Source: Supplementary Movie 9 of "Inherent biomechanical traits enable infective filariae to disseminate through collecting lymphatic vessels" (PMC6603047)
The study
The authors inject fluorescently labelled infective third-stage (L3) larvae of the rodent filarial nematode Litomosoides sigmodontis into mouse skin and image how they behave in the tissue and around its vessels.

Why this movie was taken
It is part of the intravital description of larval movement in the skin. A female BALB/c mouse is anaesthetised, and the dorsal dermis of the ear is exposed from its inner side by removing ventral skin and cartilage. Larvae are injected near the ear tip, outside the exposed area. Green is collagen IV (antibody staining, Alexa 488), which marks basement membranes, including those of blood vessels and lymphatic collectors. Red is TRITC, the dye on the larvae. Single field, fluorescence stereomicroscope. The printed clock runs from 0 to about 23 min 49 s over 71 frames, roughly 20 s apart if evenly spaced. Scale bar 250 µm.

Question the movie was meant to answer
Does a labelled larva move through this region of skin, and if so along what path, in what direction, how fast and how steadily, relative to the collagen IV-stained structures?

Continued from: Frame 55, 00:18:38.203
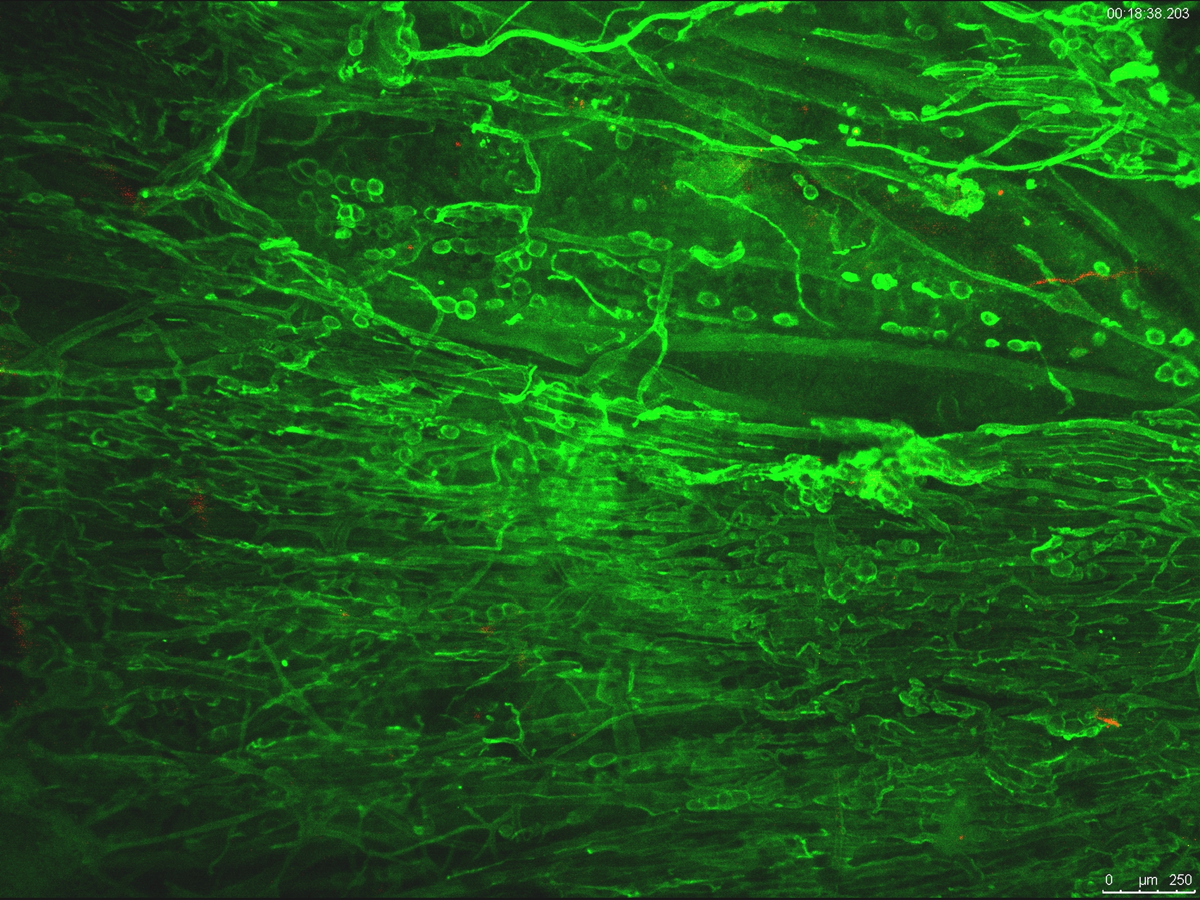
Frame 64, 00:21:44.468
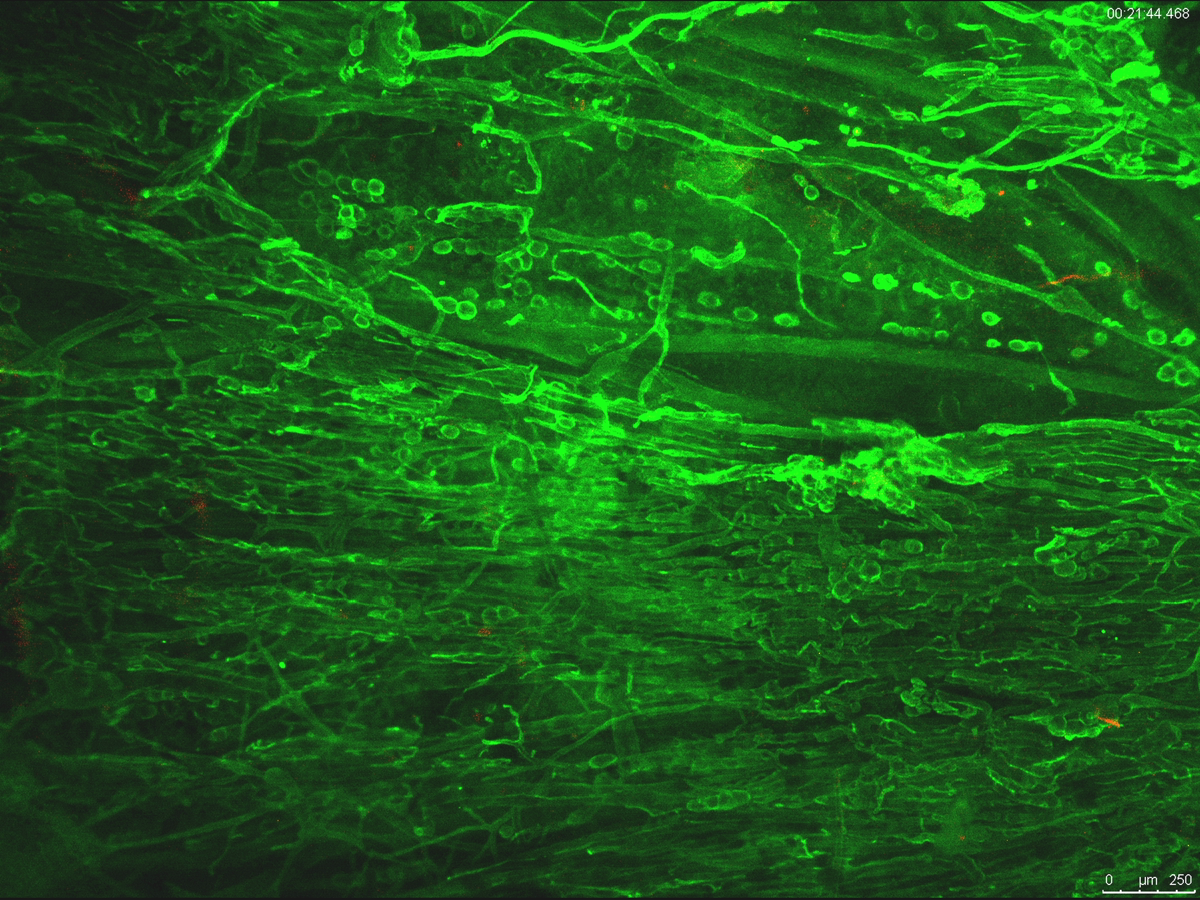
The larva has stopped making headway but is still alive and working in place. Its visible part bends and straightens beside the oblique vessel and adipocyte without gaining ground. The TRITC-labelled body is kinked with its rear drawn forward near 20 min, smoother and stretched back by about 20 min 42 s, and goes through a second such cycle, drawn up at about 21 min 3 s and stretched at 21 min 23 s, before drawing up again by 21 min 44 s. Each swing moves the rear by about 60 µm, yet it ends only some 30 µm ahead of where it began, while the faint front stays just past the adipocyte. The collagen IV outlines hold still, so these are the worm's own movements.

The forward slip described in the last note has therefore not continued, and the kinks have not led to a surge. Repeated bunching without progress suggests that the hidden front is held, probably by denser matrix or the structure it has met, although undirected probing would look similar. By the end the TRITC signal is about as bright as at the start, so the visible part has probably not sunk further. The basement membranes show no breach, and vessel entry is not shown.

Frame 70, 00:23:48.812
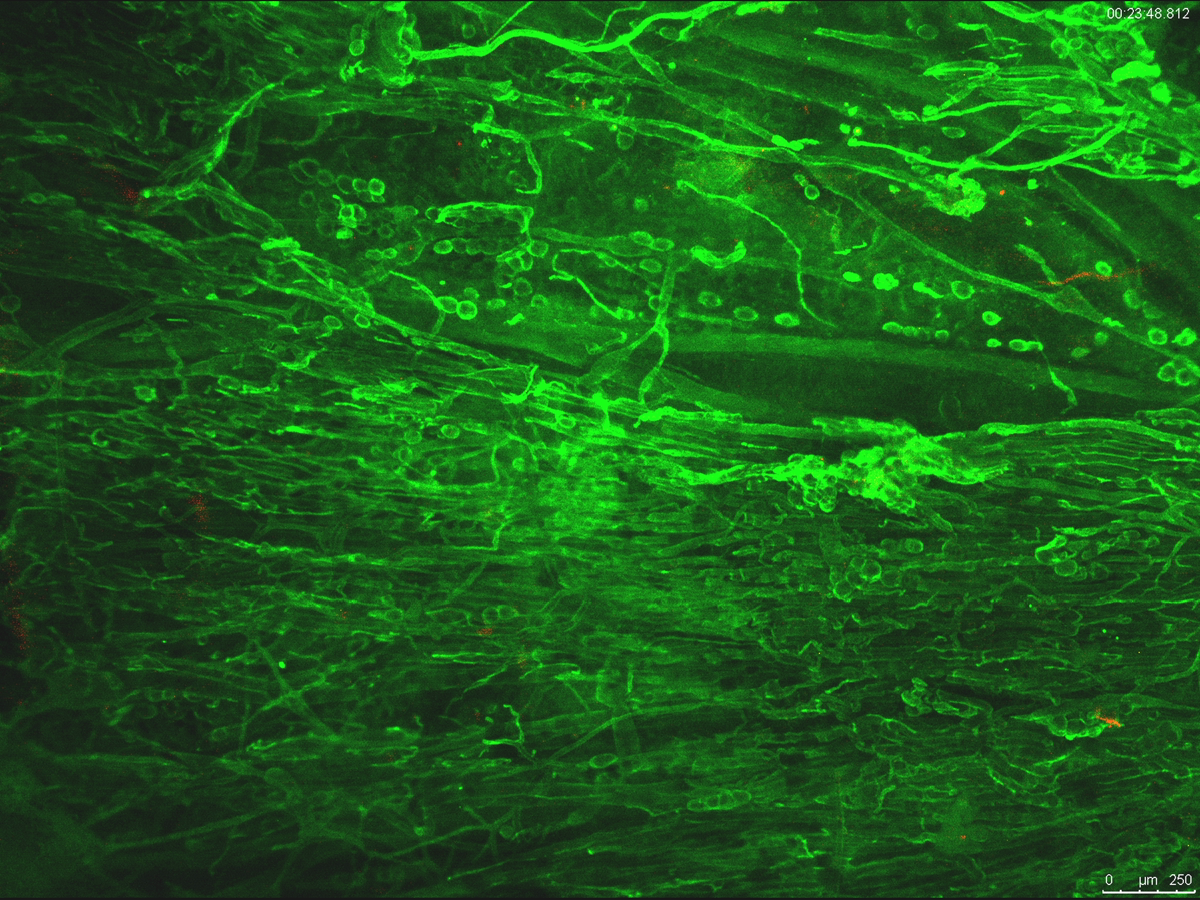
The larva stays held at the same spot, alive but making no headway as the recording ends. Its TRITC-labelled body lengthens rearward by about 50 µm by 22 min 47 s, draws up by about 70 µm by 23 min 28 s, and finishes gently curved between the oblique vessel and the adipocyte. The faint front is still just beyond that cell. This is another bend-and-straighten cycle without a surge, so the worm's muscles are still working but its bends are not gaining ground. Resistance at the hidden front remains the likeliest cause, although a voluntary pause or probing would look the same, and light damage is possible because the fluorophore on labelled larvae can be phototoxic (PMC6978462).

In just over 19 min this worm covered about 2.4 mm, from the forked vessel and then along the adipocyte row, nearly all before 12 min, with its front moving in bursts of up to 24 µm/s once among the fat cells, separated by stalls. That pattern suits crawling through loose interstitial matrix. The collagen IV outlines remain intact, and no vessel entry by this worm is seen, though its front is hidden.

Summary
A filarial larva moves through this living ear dermis by bending and straightening, while the collagen IV-marked basement membranes of vessels and adipocytes keep their outlines. Earlier, compact TRITC-bright bodies appear briefly: at 41 s roughly in line with a wide, dark-centred band, and at 1 min 2 s inside it, beside what look like valve leaflets, so the band is probably a vein or collecting lymphatic. At 4 min 29 s a slender larva about 0.7 mm long lies across the forked vessel, probably dipping beneath it, and enters the fat-cell layer. It stalls, draws back and coils its tail by 8 min 17 s, then surges. Its longest run comes after 9 min 19 s, broken by a halt and by a coil around one adipocyte at 11 min 3 s, and by 11 min 44 s its front is close to another. The front stops by about 13 min 27 s; the rear is drawn up until about 18 min 38 s while the visible part shortens and dims, probably as it slips deeper. It bends in place until the recording ends. Nematodes move by longitudinal muscle working against a pressurised body; this larva probably braces its bends against neighbouring cells and matrix, advancing where tissue yields and stalling where it resists.

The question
Yes, a labelled larva moves through this skin, but the movie answers the question only partly. Between 4 min 29 s and 11 min 44 s it covers about 2.2 mm, from the forked vessel along the adipocyte row and past the oblique vessel, keeping one general heading. Movement is unsteady: the mean is roughly 5 µm/s, with bursts up to 24 µm/s, halts, one clear reversal, and almost no headway after 13 min 30 s. The frames at 4 min 29 s, 9 min 19 s, 12 min 25 s and 18 min 38 s show this best. It crosses vessel outlines without visible breaks, suggesting an interstitial path, but depth is unresolved. Whether larvae used a vessel at the start, or this one met a vessel wall at the end, remains unclear.

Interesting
First, the early bodies, if one worm, imply about 85 µm/s, which could mean carriage inside a lymphatic: mean lymph speeds of about 50 to 100 µm/s are reported in mouse hindlimb vessels (PMC4932526). Confidence is low: they may be two worms, and the valve-like arcs fit veins as well as collecting lymphatics (PMC3581585). Faster imaging with a lymphatic reporter and lymph-filling dextran would test this.

Second, the larva bunches before surging: its tail is looped at 8 min 17 s, and its midbody is coiled around an adipocyte at 11 min 3 s, just before a 14 µm/s advance. It may be bracing on cells or searching for an easier path. The pattern is clear, its purpose is not. Tracking body curvature at higher frame rates, with second-harmonic imaging of fibrillar collagen, would show whether stalls coincide with dense matrix.

Third, collagen IV outlines stay intact along its route, shifting no more than 2 to 3 µm even at the coiled adipocyte, suggesting it squeezes between structures rather than digesting or tearing them. Confidence is moderate, since small holes or damage at other depths could be missed. High-resolution z-stacks along the track, with and without protease inhibitors, would test this. They would also show whether the late dimming is a descent, and whether the front, which fades just past a thin strand edging a dark strip, has met a vessel.

